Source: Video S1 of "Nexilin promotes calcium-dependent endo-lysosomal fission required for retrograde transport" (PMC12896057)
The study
The authors use siRNA to deplete nexilin, a protein that binds actin filaments, in cultured human cells, and test what it does at late endosomes and lysosomes.

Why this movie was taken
It follows these organelles over hours in living U2OS cells. The cells were treated with siRNA and then transiently transfected with GFP-Rab7b; Rab7b is a small GTPase found on late endosomes/lysosomes. The GFP signal is shown in greyscale. Three panels, labelled in the frames: left, control siRNA; middle, siNexilin#1; right, siNexilin#2 (two different siRNAs against nexilin). Spinning disk confocal microscope, stacks of 3-5 z-planes, one time point every 5 min. Imaging began 6 h after GFP-Rab7b transfection, according to the caption. The caption gives 15 h of imaging, but the clock printed in this file runs from 00:00 to 06:00 h:min (73 frames). Scale bar 5 µm.

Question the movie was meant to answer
How do the Rab7b-positive compartments behave over time, and does this differ between control cells and cells treated with siRNA against nexilin?

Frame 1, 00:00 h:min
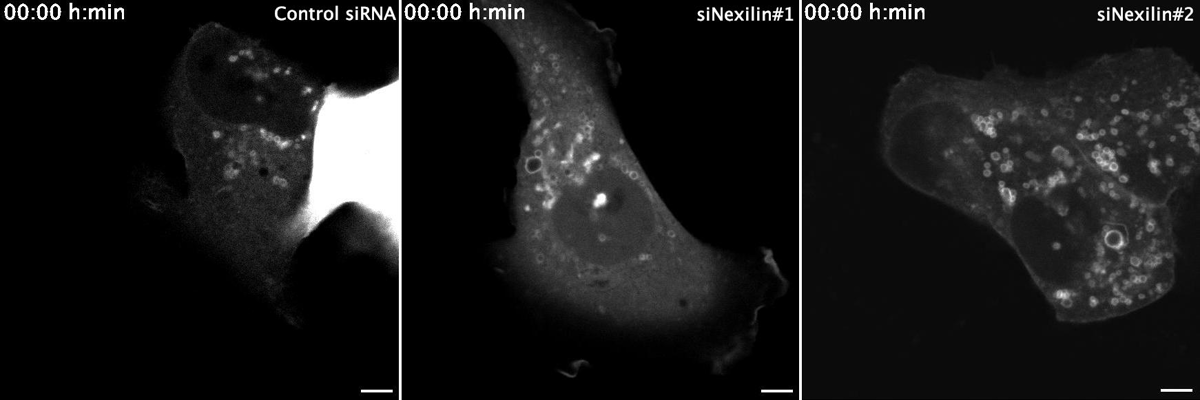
Rab7b is a small GTPase that switches between a soluble, GDP-bound pool and a GTP-bound form anchored in the membranes of late endosomes and lysosomes. The haze of GFP-Rab7b through the cytoplasm is therefore probably the soluble pool, and the rings are the limiting membranes of organelles with unlabelled lumens. These organelles normally exchange membrane by fusion, fission and tubulation, and microtubule motors position them. Actin and myosin help to constrict, split and tether them, and other work links Rab7b to myosin II and to transport from endosomes to the Golgi (PMC8487646). The experiment asks whether losing the actin-binding protein nexilin upsets this balance.

Depletion precedes filming, so any effect may already be present. The control cell holds a modest set of small compartments, mostly gathered beside the nucleus. The siNexilin#1 cell has clusters and small rings near its nucleus plus one vacuole about 2.7 µm wide; a very bright mass overlies the nucleus. The siNexilin#2 cells, apparently more than one, are packed with distinct rings, mostly about 1 µm wide, with one of about 2.5 µm. That suggests enlargement of a few organelles, but expression clearly varies (the control's neighbour is saturated), and excess Rab7b could itself swell endosomes. Few cells are shown, so growth or fusion over time will be more telling.

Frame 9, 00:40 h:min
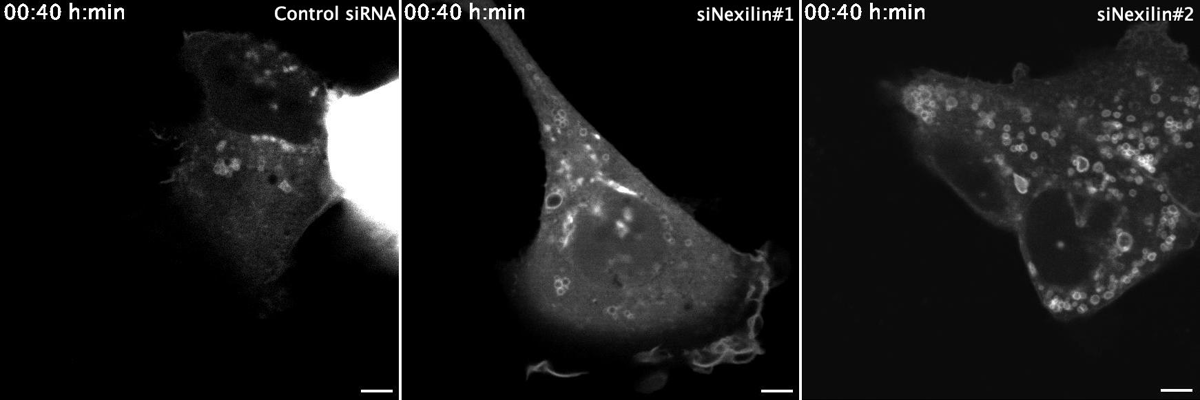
Over these 40 minutes the Rab7b compartments are mostly repositioned, with no clear growth. In the control cell they stay small and hug the nucleus, with a few loosely clustered farther out, apparently touching without merging.

The siNexilin#1 cell polarises: its rear narrows into a tail while the opposite margin ruffles more and more, so depletion leaves actin-driven protrusion working. Its compartments crowd into the narrowing region, a bright elongated structure lies along the nucleus by 00:40, and small rings cluster on the ruffling side. The mass over the nucleus separates into several pieces, so it was probably packed organelles.

In the siNexilin#2 cells, rings gather at one pointed cell tip, sharpening after 00:25, and others line the lower edge. Microtubule motors or the changing cell shape could move them there. The largest round ring stays about 2.3-2.6 µm wide while its rim fades, so it is probably slipping out of the focal planes rather than shrinking. A second large compartment near the cell centre, about 2-2.5 µm wide, is angular and dented by the small rings pressed against it, which suggests adhesive contact without fusion. Thus nothing here yet shows that depletion drives progressive enlargement.

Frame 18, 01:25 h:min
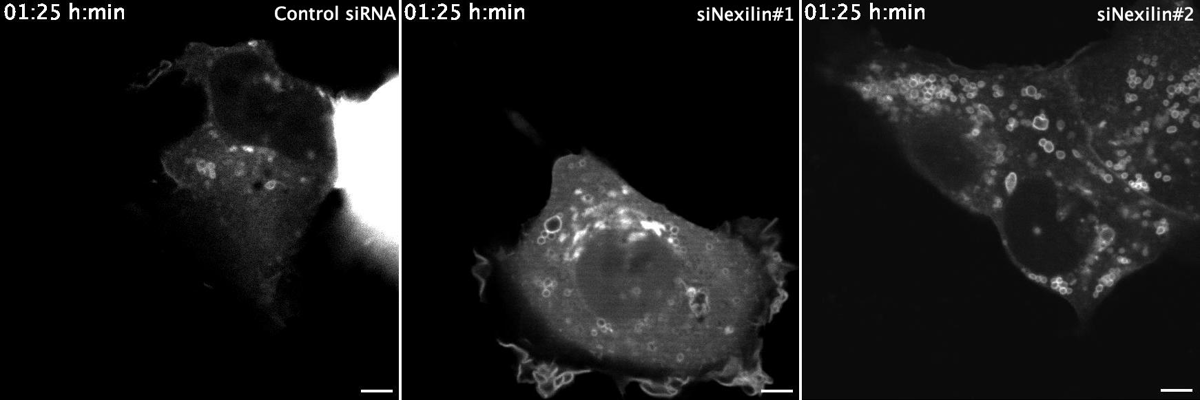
The siNexilin#1 cell has probably taken up fluid by macropinocytosis. A vacuole about 5 µm wide appears beside its ruffling margin at 01:00, moves toward the nucleus and shrinks to roughly 3.5-4 µm by 01:10. By 01:20 its thin rim carries bright GFP-Rab7b patches and small rings, and its dark lumen contracts further. In other cells, macropinosomes mature this way, losing fluid and membrane while acquiring late-endosomal proteins; here the patches could be Rab7b recruitment, docked organelles or fusion. This vacuole therefore grew neither from visible Rab7b rings nor, necessarily, from nexilin loss. The older, smaller vacuole persists, with small rings beside it but no clear fusion.

The same cell's tail thins and apparently snaps around 01:20, leaving a fragment. The cell body rounds up, ruffling on several sides, while its Rab7b compartments condense around the nucleus.

In siNexilin#2, the tip cluster spreads along the cell edge and the lower row thins, without consistent growth. Control compartments remain small and juxtanuclear while that cell extends and withdraws a thin process.

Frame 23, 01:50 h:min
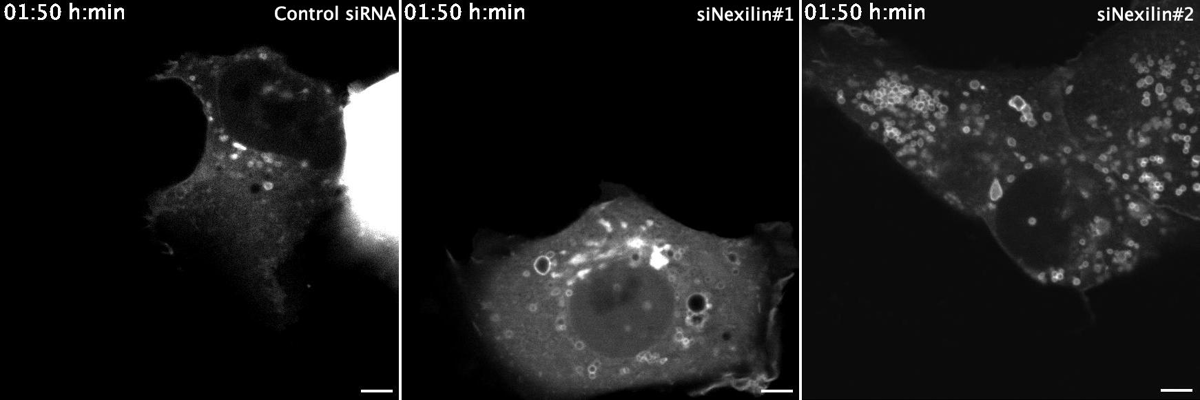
The siNexilin#1 cell now carries two neighbouring vacuoles with opposite fates. The presumed macropinosome keeps condensing: its lumen narrows to about 1 µm by 01:30-01:35 inside a thick rim of GFP-Rab7b patches, as expected if it loses fluid and gains late-endosomal membrane. From about 01:40 a second, dark vacuole inflates directly against it, its lumen widening from about 1.3 to 2.5 µm by 01:50, while the patchy remnant stays beside it. The new vacuole could have budded from the macropinosome or been a separate small one that took up fluid; its first membrane is too small to trace. The older vacuole stays near 2.6 µm, so the small rings beside it are not visibly feeding its growth.

Ruffling dies down on most sides and persists mainly at one flank as the cell spreads wider after losing its tail. Beside its nucleus, bright lobed structures draw together into one compact mass by 01:50, consistent with clustering or tethering; fusion cannot be resolved.

In siNexilin#2, the dense tip cluster loosens into many separate rings. The angular, bright-rimmed compartment near the cell centre, already angular at 01:25, meets a pair of smaller rings around 01:35 and keeps them in a chain, so this is docking, with each rim still separate. Control compartments remain small and juxtanuclear.

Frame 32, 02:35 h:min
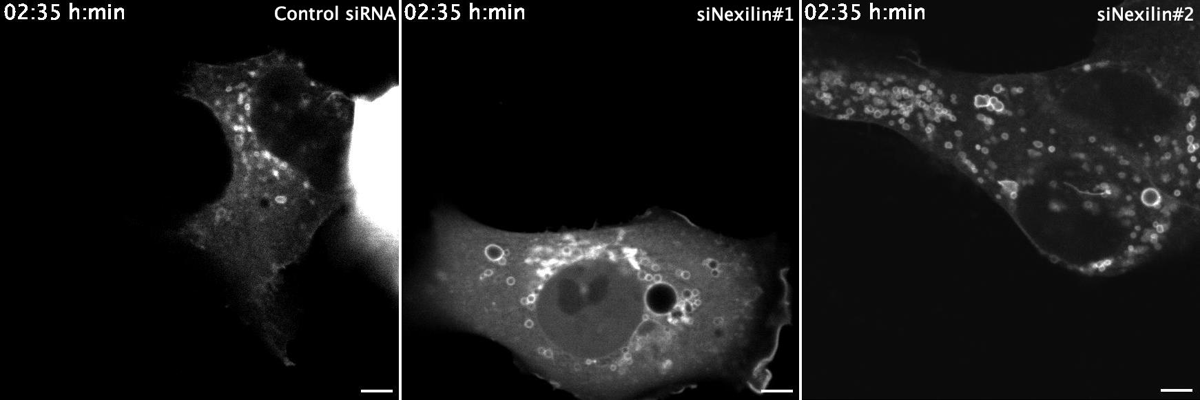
The siNexilin#1 cell now shows sustained enlargement of one organelle: the dark vacuole beside its nucleus widens steadily, its lumen growing from about 2.7 to 4.7 µm across. The condensed, Rab7b-rich remnant of the presumed macropinosome stays docked against it throughout, and small Rab7b rings gather on the same outer side by 02:35. Net fluid entry, reduced membrane removal or fusion with small rings could each explain the growth, but no merger is resolved and the remnant itself is not consumed. The older vacuole argues that contact alone is not enough: a rosette of rings docks on it at 02:00, mostly disperses by 02:30, and its size hardly changes.

A further large compartment appears at the lower side of the nucleus at 02:00, about 3-4 µm across, with bright granules inside a Rab7b-positive outline. It fades as if leaving the focal planes, and by 02:35 a pale compartment, probably the same one, lies close to the dark vacuole. The compact mass at the nucleus breaks up into smaller elements, so that clustering was reversible.

In siNexilin#2, the central group still shows separate rings at 02:35, so docking has held for an hour without complete fusion. Another ring of about 2.5 µm sharpens beside the nucleus, and a Rab7b-positive tubule several micrometres long extends over the nucleus from 01:55, so depletion does not abolish tubulation.

Control compartments become more numerous or brighter along the nucleus but stay small.

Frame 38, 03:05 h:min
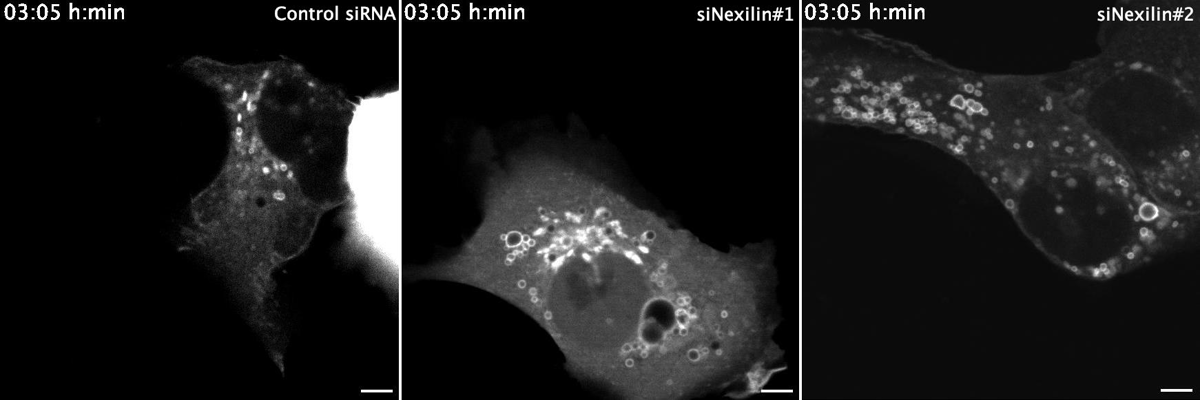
The siNexilin#1 cell now offers the best candidate so far for two large organelles merging. The pale compartment that lay near the dark vacuole at 02:35 becomes a distinct round one beside it by 02:45; it is probably the granular compartment first seen at 02:00. Its lumen looks about as GFP-rich as the cytosol, perhaps because cytosol above or below it is imaged too. Its rim brightens, and by 03:00 it presses into the dark vacuole across a broad contact. By 03:05 the two share one outline and its lumen has dropped to about half the cytosolic signal, while a curved boundary still bulges into the dark vacuole. Fusion with mixing of contents fits this sequence, although engulfment, or movement of the pair in depth, could also produce it. The dark vacuole itself stays near 5 µm before the contact, so its earlier swelling has paused.

This cell also repolarises: a broad lamella spreads from 02:45 while the opposite side narrows and flank ruffling declines. Perinuclear compartments fan out toward the lamella, probably following reorganised microtubules. Rings dock again on the older vacuole without clearly enlarging it.

In siNexilin#2, the central large rings remain paired but separate, again favouring docking, and the tip rings stay crowded. Control compartments remain small, many lined up along the nucleus.

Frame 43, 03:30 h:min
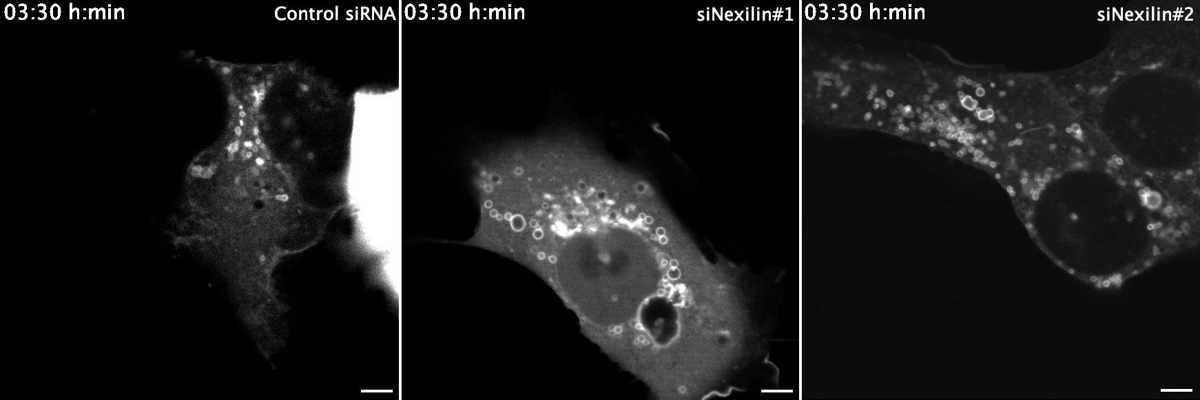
In the siNexilin#1 cell, the close contact at 03:05 resolves into a single large organelle. From 03:10 one continuous Rab7b-positive rim encloses a dark lumen, roughly 6 by 7-8 µm, and the grey body is reduced to a small inclusion that persists to 03:30. This strengthens the case for fusion, with the inclusion perhaps leftover membrane or trapped cytosol; engulfment or infolding remains possible because the pore itself is not seen. After 03:10 the size changes little, so growth came in a step rather than continuously.

Small rings string along the nuclear edge up to this vacuole, perhaps following microtubules, while bright compartments pack more tightly against the nucleus. The older vacuole sheds much of its rosette without growing, again showing that docking need not lead to fusion.

In siNexilin#2, the rings thin out at the tip and shift toward the cell body; the central large rings stay paired. By 03:30 several control compartments show open lumens, but they remain small, and a few gather at the opposite cell edge.

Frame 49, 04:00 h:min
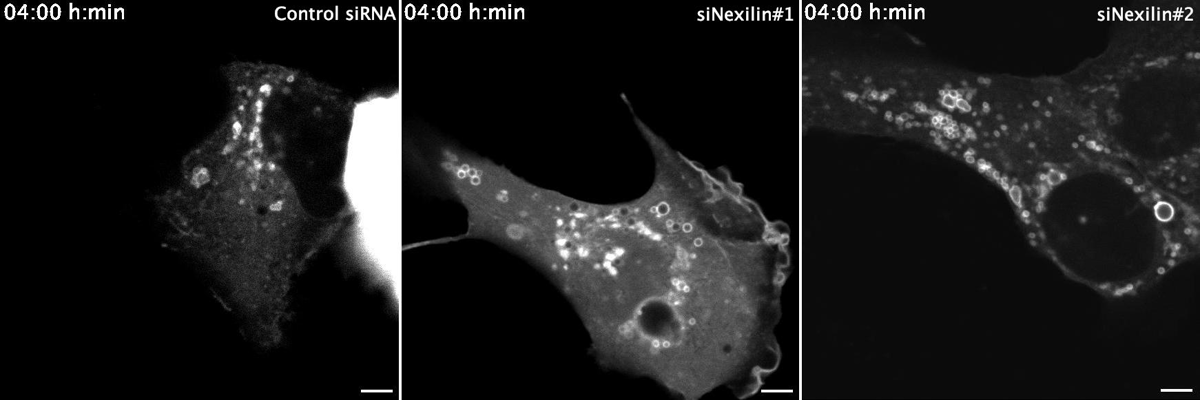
The siNexilin#1 cell reverses polarity. Its earlier lamella withdraws into a narrow tail and a thin spike, while vigorous ruffles build on the opposite flank from 03:40, so actin-driven protrusion continues at this depletion. A few rings are carried into the tail, and bright compartments appear over the nucleus, probably because the cell is changing thickness.

The large vacuole stops growing. It keeps its pear shape and inclusion until about 03:55, then by 04:00 looks rounder, with a dark lumen near 5-6 µm and only grey material along one side. Fluid loss or absorption of the inclusion could explain this, as could a shift in depth, since the nuclear outline also blurs. The string of rings leading to it disperses from 03:45 without adding to its size, so these contacts were mostly transient.

In siNexilin#2, small rings cluster around the central large ones, which still have separate rims; the perinuclear ring brightens but stays near 3 µm. Control compartments remain small, with one compact group at the cell edge.

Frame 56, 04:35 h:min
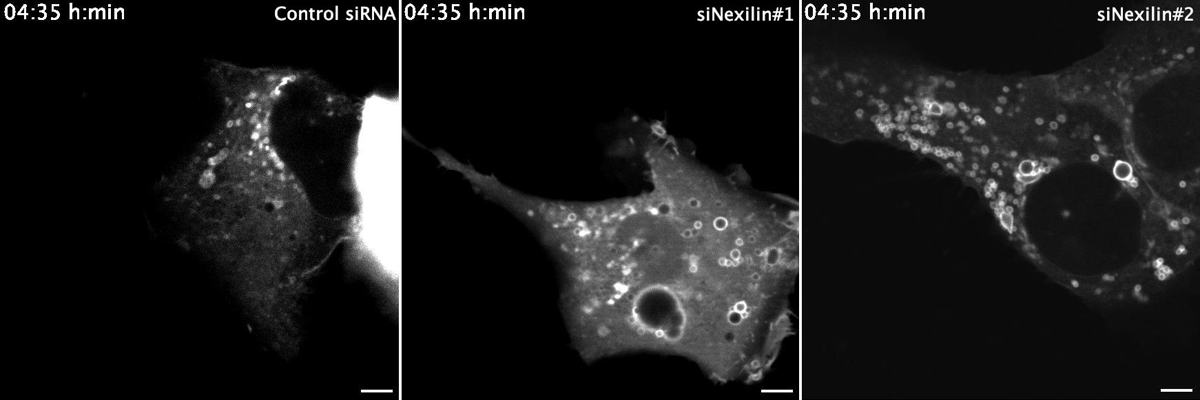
The siNexilin#1 cell probably turns its ruffling into fresh fluid uptake. As the ruffles fold vigorously around 04:10-04:15, many small dark vacuoles appear near that margin and become numerous by 04:20-04:25. Several have thin, faint rims, while others nearby carry bright GFP-Rab7b rims and touch in twos and threes by 04:35. This mixture fits macropinosomes at different maturation stages, although spreading and thinning of the cell could also bring existing vacuoles into view. One rimless dark body beside them is not part of this wave: it was already there before 04:00, and it may be a lipid droplet or another organelle that excludes GFP.

The pear shape and side lobe of the large vacuole become distinct again by 04:20, so its rounding at 04:00 was probably a depth effect rather than absorption of the inclusion. It also widens slightly, its main lumen reaching about 6 µm, but rings at its base stay separate. As the tail thins, its rings cluster at 04:10 and then leave, apparently toward the cell body.

In siNexilin#2, the perinuclear ring travels along the nucleus, staying near 2.7 µm. Small rings gather at another site on the nuclear edge around a ring that is already visible at 04:05 and stands out by 04:30 at about 2 µm; fusion or a shift into focus could explain this. The crowded central cluster loosens. Control compartments remain mostly small.

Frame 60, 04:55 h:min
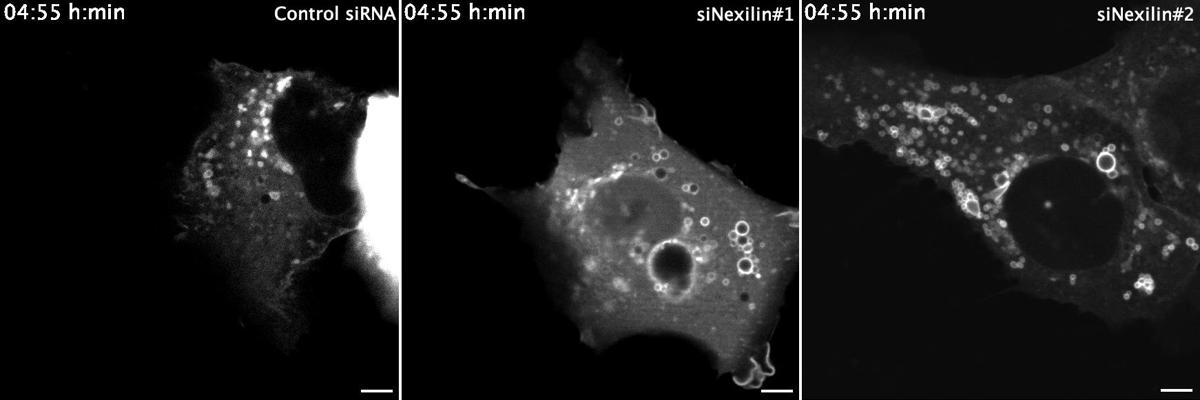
The siNexilin#1 cell appears to be maturing the vacuoles it recently formed. Near the ruffling margin, a bright Rab7b ring about 1.6 µm wide and a darker, thin-rimmed vacuole of about 1.8 µm touch until 04:40. From 04:45 a single bright-rimmed vacuole just over 2 µm wide lies there, close to the size expected if the two volumes combined, with a bright patch on its rim that could be surplus membrane. That suggests fusion, although one could have left the focal planes. Other vacuoles assemble into a chain by 04:55 but keep separate rims. The rimless dark body next to them acquires no Rab7b in these 20 minutes; as it has been there since before the uptake, it may not be a macropinosome at all.

The large vacuole changes little in size and keeps its side lobe while rings at its base stay separate. The tail retracts to a short spike and a new lamella spreads beside it. Compartments line up along the nuclear edge, possibly on microtubules.

In siNexilin#2, the ring that emerged by 04:35 lies against a flattened compartment curved along the nucleus and becomes less distinct, so that enlargement did not last; the other perinuclear ring stays near 3 µm. Another group packs into a tight clump. Control compartments brighten beside the nucleus but remain small.

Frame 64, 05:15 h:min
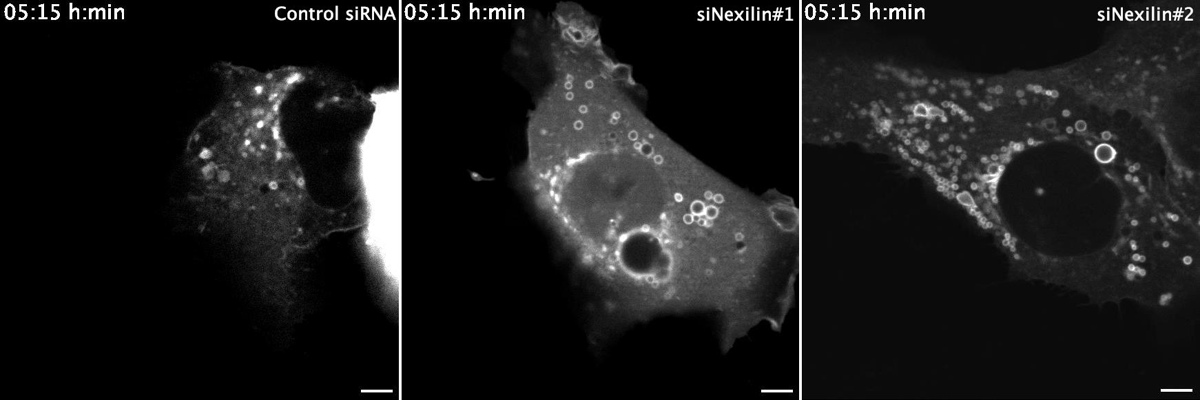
The siNexilin#1 cell now clusters and matures its vacuoles rather than visibly fusing them. The chain near the ruffling flank packs into a compact rosette by 05:15 with its rims still separate, so tethering outpaces visible fusion. Beside the nucleus, a dark vacuole with only a faint rim gains a distinct one by 05:15 as small rings settle against it, which fits Rab7b recruitment or membrane delivery. Behind the newly ruffling end, separate rings appear from 05:05. They may be young macropinosomes, but they already carry Rab7b, so transport from elsewhere is possible.

The large vacuole's main lumen measures about 6-6.5 µm, with no stepwise gain despite many contacts. Its side lobe looks more sharply partitioned by 05:10, which favours a retained or docked compartment over full merging. The tail spike appears to detach by 05:15.

In siNexilin#2, the tight clump loosens into individual rings, showing reversible clustering, and the perinuclear ring stays near 3 µm. In the control cell, two mottled bodies about 2 µm wide lie near the cell edge at 05:10-05:15. They may be large compartments or tight clumps of smaller rings, like the ring clusters this cell has shown since the start, so they are weak evidence for enlargement without depletion.

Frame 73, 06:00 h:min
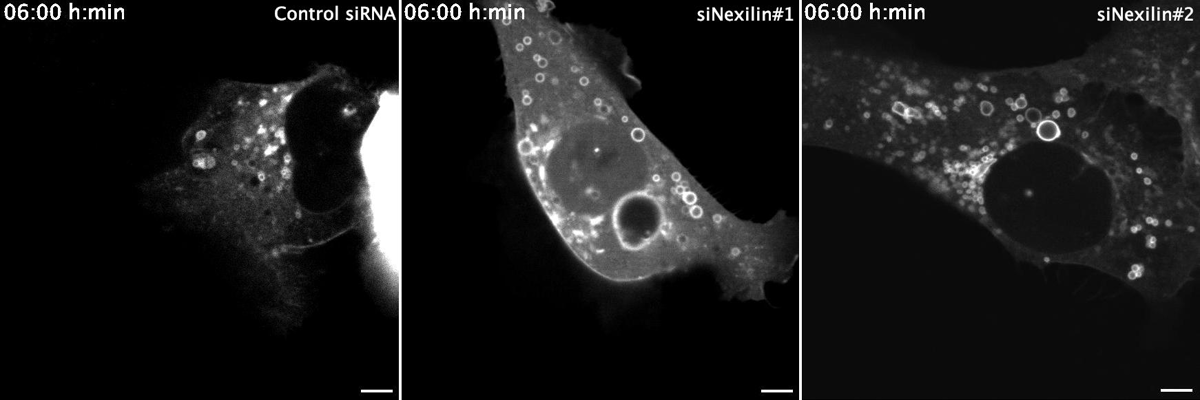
The siNexilin#1 cell appears to finish merging the two parts of its large vacuole. The side lobe is still a separate grey body at 05:20-05:35, then opens into the main lumen by 05:40, and a single Rab7b-positive rim now encloses a dark lumen about 6.5 by 7.5-8 µm, with only small inclusions near the rim. The 05:15 reading that the lobe was merely retained or docked now looks less likely, though infolding or rotation in depth could contribute, since some grey remains at one end at 06:00. The whole outline widens modestly, from about 7.5 to just over 8 µm, so most of this is consolidation of existing volume. The rosette persists until about 05:50, then strings out into separate rings by 06:00, so that tethering was reversible. Ruffling fades as the cell elongates and one side becomes a smooth arc, squeezing compartments against the nucleus.

In siNexilin#2, rings crowd at one nuclear pole, while the bright ring near 3 µm slides along the nucleus. A thin-rimmed vacuole of about 2 µm appears beside it by 05:30, moves round it and stays in contact without merging, another case of docking without visible fusion.

Control compartments stay small: the 3 µm group at the cell edge is a clump of several rings, each under about 2 µm. The depleted cells thus hold more rings and a few much larger ones, but so few cells with unequal expression cannot establish nexilin loss as the cause.

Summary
Rab7b-positive late endosomes and lysosomes normally balance fusion against fission, fluid entry against loss, and motor-driven movement against tethering. Actin contributes to several of these steps. The control compartments stayed small and mostly near the nucleus; groups 2-3 µm across at the cell edge, early and late, were mainly clumps of smaller rings.

The siNexilin#1 cell ruffled, lost its tail around 01:20 and repolarised more than once. A presumed macropinosome about 5 µm wide appeared at 01:00, shrank and condensed into a Rab7b-rich remnant. From about 01:40 a second, dark vacuole inflated against this remnant, its lumen reaching about 4.7 µm by 02:35. Another large compartment, first seen at 02:00, probably merged with it at 03:05-03:10. The last partition opened by 05:40, leaving one vacuole with an outline of about 8 µm. New vacuoles appeared near the ruffles from 04:15-04:20.

The siNexilin#2 cells held many rings from the start. These clustered and dispersed repeatedly, while the largest round ones stayed near 2.5-3 µm.

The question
The movie answers this partly. Compartments in all panels move, gather and separate, and most contacts do not visibly end in fusion. The depleted cells show more Rab7b rings than the control at every stage, but the typical ring is about 1 µm wide in all three panels; the depleted cells differ in also holding a few rings above 2 µm. Pronounced enlargement over time rests mainly on one vacuole in the siNexilin#1 cell (01:50, 02:35, 03:10, 06:00); siNexilin#2 shows no comparable growth. The two siRNAs therefore agree on abundant rings but not on progressive swelling. With so few cells, unequal GFP-Rab7b expression, limited depth and depletion preceding filming, nexilin loss cannot be established as the cause.

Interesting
Macropinocytosis may supply some of the large vacuoles. The siNexilin#1 cell ruffles vigorously, and vacuoles appear near the ruffles at 01:00 and from 04:15. I am moderately sure of that, but less sure that it feeds the biggest vacuole, which grew beside the shrunken macropinosome rather than from it. The siNexilin#2 cells ruffle much less, so this uptake may belong to one cell. Fluorescent dextran pulses, with or without EIPA, in many control and depleted cells would test this and whether depletion increases uptake.

Docking seems separable from fusion. Rosettes around the older vacuole (02:00-02:30) and near the ruffling flank (05:15-06:00) dispersed without clear growth, and large rings in siNexilin#2 stayed docked for an hour or more with separate rims. I am fairly sure the contacts were mostly fusion-free, but unsure whether depletion matters. Content-mixing assays with two dextrans, plus HOPS depletion and siRNA-resistant nexilin rescue, would show which step is affected.

The large vacuole probably merged in stages: the partner's lumen darkened while a boundary was still visible at 03:05, and a partition or inclusion persisted until about 05:35. Slow resolution of leftover membrane could explain this, but so could infolding or depth; my confidence is low to moderate. Faster full-depth imaging with a lumenal dye and an actin probe, or correlative electron microscopy, would distinguish these.

